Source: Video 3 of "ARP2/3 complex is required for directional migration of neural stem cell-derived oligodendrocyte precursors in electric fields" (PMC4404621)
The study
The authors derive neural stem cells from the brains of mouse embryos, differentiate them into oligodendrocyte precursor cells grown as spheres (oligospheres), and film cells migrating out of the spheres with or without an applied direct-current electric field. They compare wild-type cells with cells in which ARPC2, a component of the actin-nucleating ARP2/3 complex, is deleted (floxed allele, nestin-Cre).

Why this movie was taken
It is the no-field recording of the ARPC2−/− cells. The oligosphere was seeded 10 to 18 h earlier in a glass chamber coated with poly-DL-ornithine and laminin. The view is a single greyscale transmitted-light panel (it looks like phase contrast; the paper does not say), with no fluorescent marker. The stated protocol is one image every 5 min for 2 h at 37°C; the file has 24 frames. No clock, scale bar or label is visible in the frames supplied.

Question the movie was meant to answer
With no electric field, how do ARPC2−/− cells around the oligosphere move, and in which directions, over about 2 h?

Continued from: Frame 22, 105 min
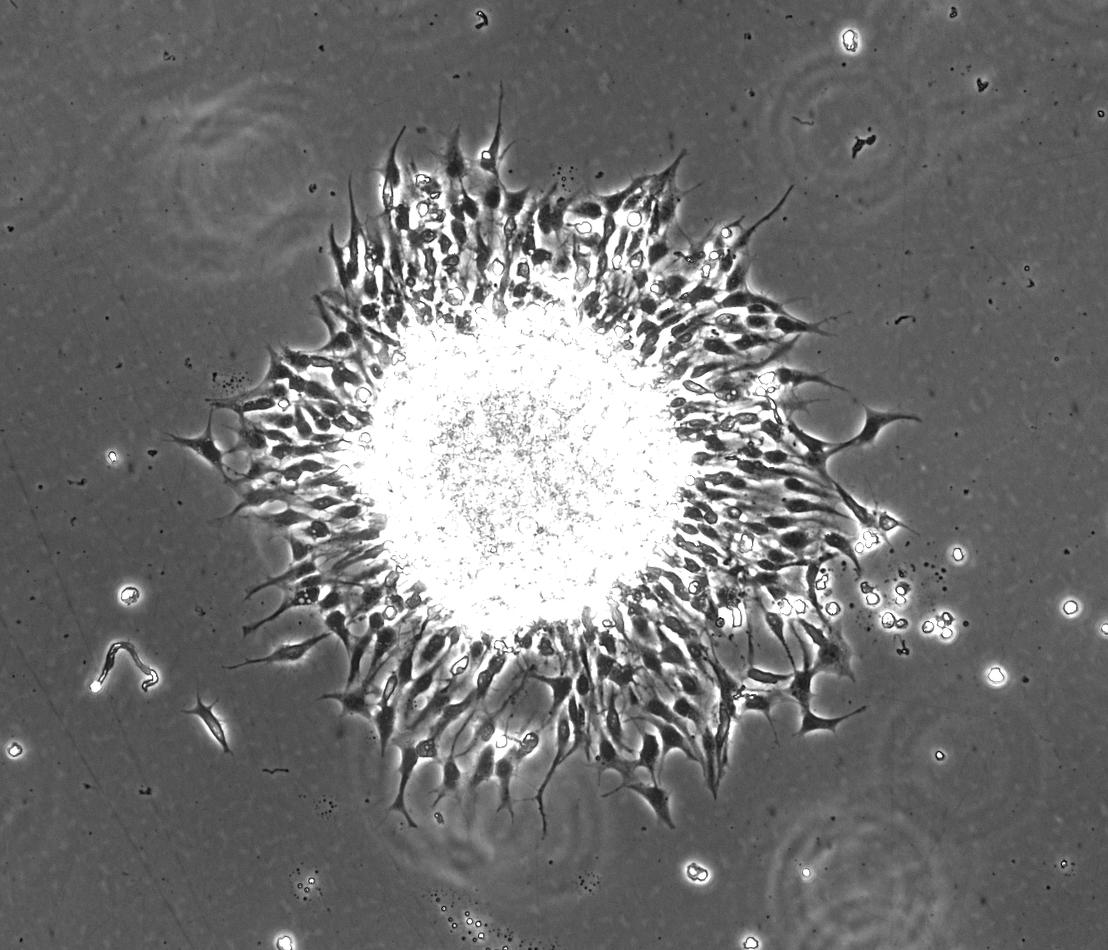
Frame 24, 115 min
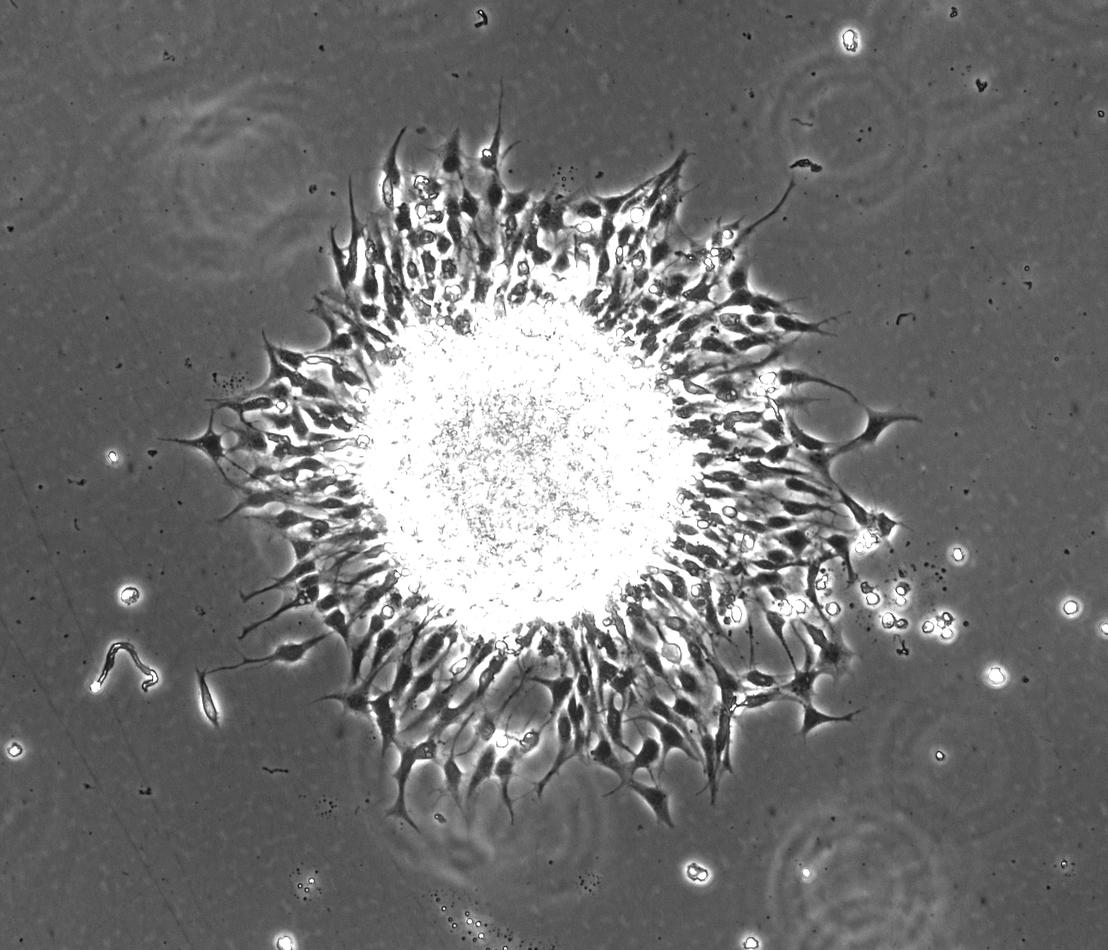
The free ARPC2−/− precursor now moves around the sphere rather than away from it, and its tip meets a process from its attached neighbour. By 110 min it stretches along its new axis and has lost the side spike facing the sphere; the one facing away goes by 115 min. By 115 min its rear has shortened and its body has shifted less than one cell length, sideways and slightly back toward the sphere, suggesting myosin-driven rear retraction against an anchored front. Most of this displacement fits within 5 min, when the neighbour's process also lengthens without its body following. These two cells were bridged before release, so this is a renewed contact; transmitted light cannot distinguish adhesion from overlap, or attraction from chance.

In the corona on the lower right, a flat inner cell rounds into a bright, smooth-edged ball between 105 and 115 min, probably rounding up to divide, although detachment or death could look the same. A small, bright-edged rim cell there darkens and flattens, probably re-spreading, while a long bottom-rim process shortens.

Over 115 min, these cells protrude, retract, detach and crawl without ARP2/3. Of 70 nuclei that could be followed throughout, half move outward by at least about a fifth of a body length and 16 by more than about half of one, some from behind the rim. Movement is outward on every side, with no shared direction.

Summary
ARPC2−/− oligodendrocyte precursors leave the sphere by a slow cycle: they extend a narrow process, hold laminin, pull the body forward and release the rear. At 0 min they already form a radially oriented corona, so 10 to 18 h without ARPC2 has not stopped emigration. From 0 to 60 min rim cells mainly extend, fork, swing and withdraw tapered processes, while few bodies advance. Without branched actin, formin- or Ena/VASP-built bundles probably drive these tips, and myosin probably pulls the bodies. Early on, a left-flank cell reaches by 15 min and slides its nucleus forward by 30 min. One lower-left cell completes the cycle: bridged to a neighbour by 40 min, it pulls outward from about 50 min, stretches its tail by 60 min and loses it by 75 min. It then contracts and re-extends twice while its axis turns from near the radius to the circumference, still gaining distance until 105 min, then moving sideways to meet that neighbour again at 115 min. Some cells behind the rim also creep outward, and one on the upper left reaches the edge. The corona's outline barely grows. Protrusion is thus fast and reversible, while body movement is slow and intermittent.

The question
With no field, most ARPC2−/− cells remodel processes within minutes but gain little ground: nuclei followed through the movie move outward by a median of about a fifth of a body length in 115 min. Movement is outward on all sides and hardly ever inward, so direction follows each cell's position, with no clear common heading. The one cell seen to detach turns toward the circumference (90 to 115 min). The movie answers partly: the types of movement and the outward pattern are clear, but crowded inner cells were only partly followed, and one sphere over 2 h could hide a weak bias. It cannot show what ARPC2 loss changes. The study's wild-type no-field movie also shows long thin processes, with many more separate cells, but its sphere is flatter and looser, so the two are not matched.

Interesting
1. The freed cell turns away from the radius (75 to 115 min). Contact or crowding may supply the radial cue; self-repulsion is described for these precursors in brain (PMC5903643). Alternatively, ARP2/3 loss itself may weaken persistence, as in Arp3-depleted fibroblasts, which keep much of their speed but explore less efficiently (PMC7882613). Confidence is low, from one cell. Tracking many detached wild-type and ARPC2−/− cells would separate these.

2. The freed cell repeatedly shortens into a compact body and re-extends on a new axis within 5 to 10 min (80 to 85 and 95 to 105 min). Contraction may reset polarity. The shape changes are clear; the mechanism is a guess. Faster imaging of actin and myosin reporters, with mild blebbistatin, would test it.

3. Outlying cells stay linked to the corona by thin processes: the outermost right-flank cell remains tethered from 0 to 115 min, and the lower-left cell breaks away only as both its tail and its bridge to a neighbour thin (60 to 80 min). Slow release may limit escape as much as weak protrusion does. Confidence is moderate for the tethers, low for their role. Cutting tethers by laser, in wild-type and ARPC2−/− cells, would test it.

